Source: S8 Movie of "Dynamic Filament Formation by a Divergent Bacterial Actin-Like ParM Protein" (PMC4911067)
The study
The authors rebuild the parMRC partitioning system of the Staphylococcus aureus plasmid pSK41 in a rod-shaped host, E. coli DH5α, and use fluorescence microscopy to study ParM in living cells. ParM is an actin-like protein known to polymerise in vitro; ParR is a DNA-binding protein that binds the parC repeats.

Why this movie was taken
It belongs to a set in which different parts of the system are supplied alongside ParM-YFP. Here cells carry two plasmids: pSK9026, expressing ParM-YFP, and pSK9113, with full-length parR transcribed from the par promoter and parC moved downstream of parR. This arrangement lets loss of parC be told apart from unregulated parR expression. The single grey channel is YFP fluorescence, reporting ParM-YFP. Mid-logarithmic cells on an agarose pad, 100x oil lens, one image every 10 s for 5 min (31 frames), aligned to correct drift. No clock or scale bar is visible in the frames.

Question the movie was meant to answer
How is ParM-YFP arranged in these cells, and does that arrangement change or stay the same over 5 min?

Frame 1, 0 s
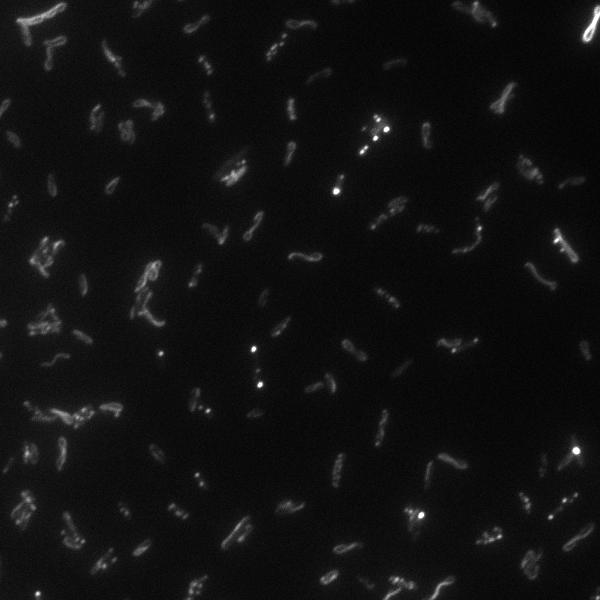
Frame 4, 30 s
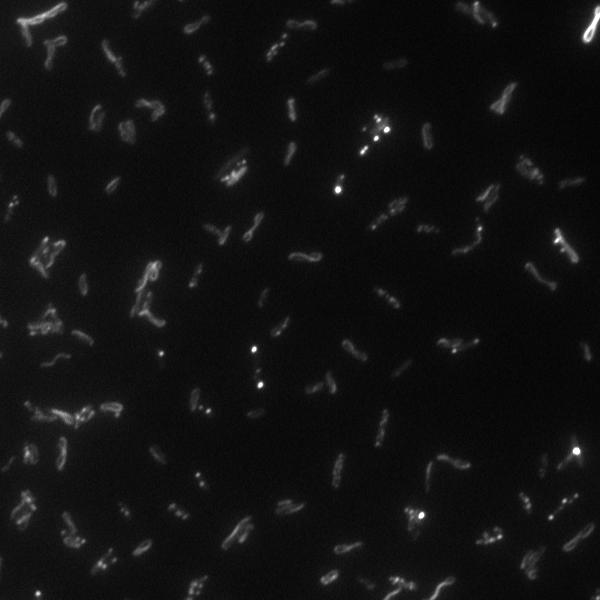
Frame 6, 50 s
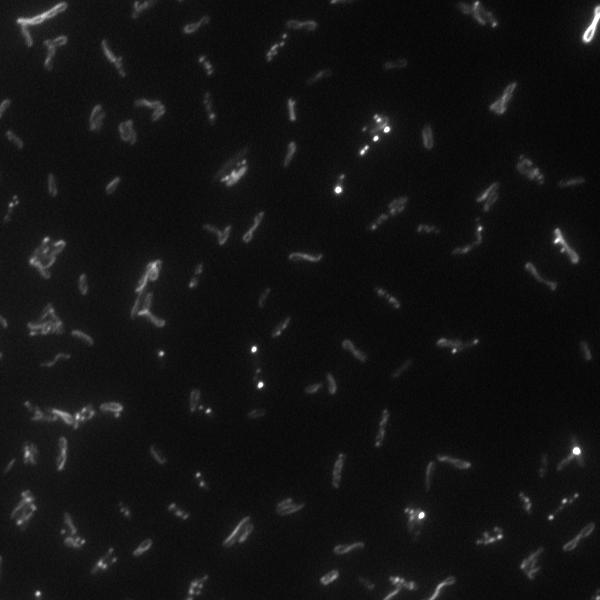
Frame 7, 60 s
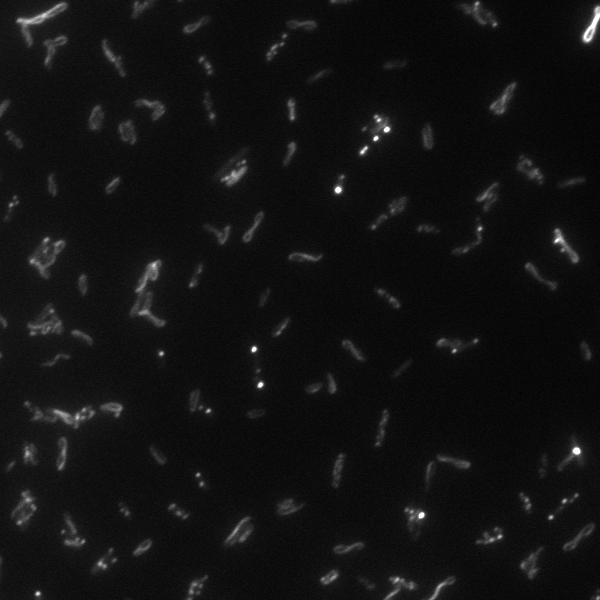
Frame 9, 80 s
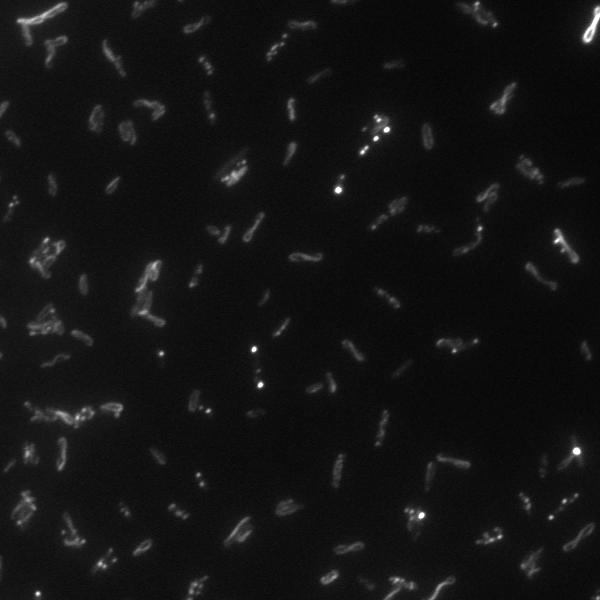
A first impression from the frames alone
Most of one cell's ParM-YFP passes from one end, through the middle, to the other end, then spreads back. Notes record the originally bright end third falling from about 35% to 24% by 140 s while the middle rises to 49%. The opposite end third then rises from 32% to 46% between 180 and 220 s. Total signal barely changes, and by 280 s the accumulation spreads back toward the middle. A bundle rolling in place cannot carry signal lengthwise. Possible causes are a sliding bundle, treadmilling polymer, or a travelling region of compaction (a fold) along a bundle that itself stays put. The fold idea is easily overlooked: it moves brightness without carrying a whole filament. One transit in one cell does not show oscillation.

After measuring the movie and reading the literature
Plasmid-sorting polymer shifts weight between bacterial cell ends
In 14 of 40 measured bacteria with a complete plasmid-sorting system, the actin-like polymer's weight shifted clearly along the cell within five minutes, and in a few it changed from being heaviest at one end to heaviest at the other; no such large shift was seen in 100 cells missing a part.

What is missing comes first: no bleached mark and no z-stack exists for this strain, so the movie shows where ParM goes but not how.

ParM is an actin-like protein that helps a plasmid reach both daughter cells. Here all parts are present (ParM-YFP, ParR, parC). The first reader saw one cell's polymer mass pass from one end to the other, and it does. In the cell at x=354, y=350, the start end falls from 44% of the signal to 25% by 150 s while the middle reaches 49%; the far end reaches 51% at 260 s, and signal has spread back to the middle by 300 s. Total fluorescence varies 3.3% around its trend and does not follow the centroid. 'Most' overstates it: the start end loses about 24% of the cell's signal, and a cable spans both ends at 60-80 s before the brighter band travels.

It is not alone. Of 40 isolated cells, 14 move their centroid more than 3 px, 7 change an end third by 24% or more, and 8 swap their heaviest end. S1, also complete, moves less: 7 of 30 cells above 2 px, 1 above 3 px, none with a 24% end change. In four movies lacking a part, 0 of 100 cells exceed 2 px, although S7 gives only 6 cells and one of them meets the loose heaviest-end criterion. Brightness matching changes nothing. This argues against drift, noise and bleaching. The target blurs slightly at 120-170 s, so some tilt cannot be excluded.

The best reading is turnover-driven remodelling of a curved bundle, about 65%. The paper shows bleached zones refilling in the sister strain and not with ParM alone. A travelling fold or coiling bundle remains possible. Directed treadmilling is not proven: velocity memory is gone by 60 s and the MSD exponent is 1.18. Ten or eleven of the 14 mobile cells turn back, against 5.8 expected from unconfined random surrogates, but confinement could explain that, and the target does not turn. Oscillation is not shown.

The paper already says, for S1, that polymers redistribute throughout the cell, and, for S8, that active turnover was evident. None of its four figures shows pSK9113 cells under the microscope. Treadmilling bacterial actins are known, for example MamK. What remains new is small: the measured shifts and their frequency, and that 12 of 40 cells are nearly static.

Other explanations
1) Whole-bundle sliding or coiling, or a travelling fold in a stationary bundle: about 0.22, alone or with turnover. For: hooks and loops where signal gathers at 220-260 s; narrowing and brightening at 130-160 s. Against: recovery after bleaching in the sister strain, so a bundle of fixed subunits is unlikely as sole cause. These pixels cannot separate it from turnover.
2) Undirected wandering of polymer clumps or bundle segments, confined by the cell: about 0.08. For: MSD exponent near 1 (1.18 here, 1.02 in S1) and short memory. Against: the target shows continuous cables.
3) Focus or tilt: about 0.05. For: the target blurs at 120-170 s (0.33-0.37 against 0.45 at 0 s). Against: gain at one end matches loss at the other, total conserved, static cells in the same frames stay near 0.3 px, brightness-matched controls never exceed 1.57 px. No z-stack.
4) Rolling of a fixed helix: cannot by itself change the width-summed axial profile if all depths are collected (inference).
5) Drift, bleaching and compression noise: rejected as main cause by the 0/100 controls and brightness matching.

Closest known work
PMC4911067 (opened; nearest, and the source): same protein and movie; reports redistribution in words (S1), turnover in words (S8), and bleach recovery (pSK7780). Left as new: only the measurement of lengthwise shifts, how many cells show them, and the near-static share. 
PMC5059902 (opened, passages): actin-like MamK, kymographs and photoconversion indicating pole-to-midcell treadmilling, also in E. coli; differs in protein, in having marked subunits, and in moving one way from the pole. 
PMC10746226 (opened, passages): Salactin grows from poles and then collapses; differs because signal is conserved here and no collapse was seen in the target. 
PMC5539076 (opened, passages): AlpC and its adapter in vitro; its introduction summarises AlfA treadmilling; no matching live kymograph in the passages read. 
PMC2814180 (Alp7A, treadmilling in cells): not in the open collection, so not read; known only by title and the source paper's description, and possibly the nearest precedent.

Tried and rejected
Other cells to the right of the paired spots were viewed; only (354,350) fits the described course. Drift, duplicate frames, brightness differences and total-signal artefacts tested. Periodic oscillation sought and not found: at most three reversals, in one dim short cell. Reversals tested against random-direction surrogates: more than expected (10-11 against 5.8), but confinement is not modelled and cells were selected for range. A claim that pSK9113 cells are more mobile than pSK7780 cells (14/40 against 1/30 above 3 px) was dropped: range per length does not differ overall (p=0.64), and S1 is crowded, with some masks taking in touching cells. A general statement that many cells move a quarter of their polymer was dropped: only 7/40 have an end-third change of 24% or more. Eight literature searches.

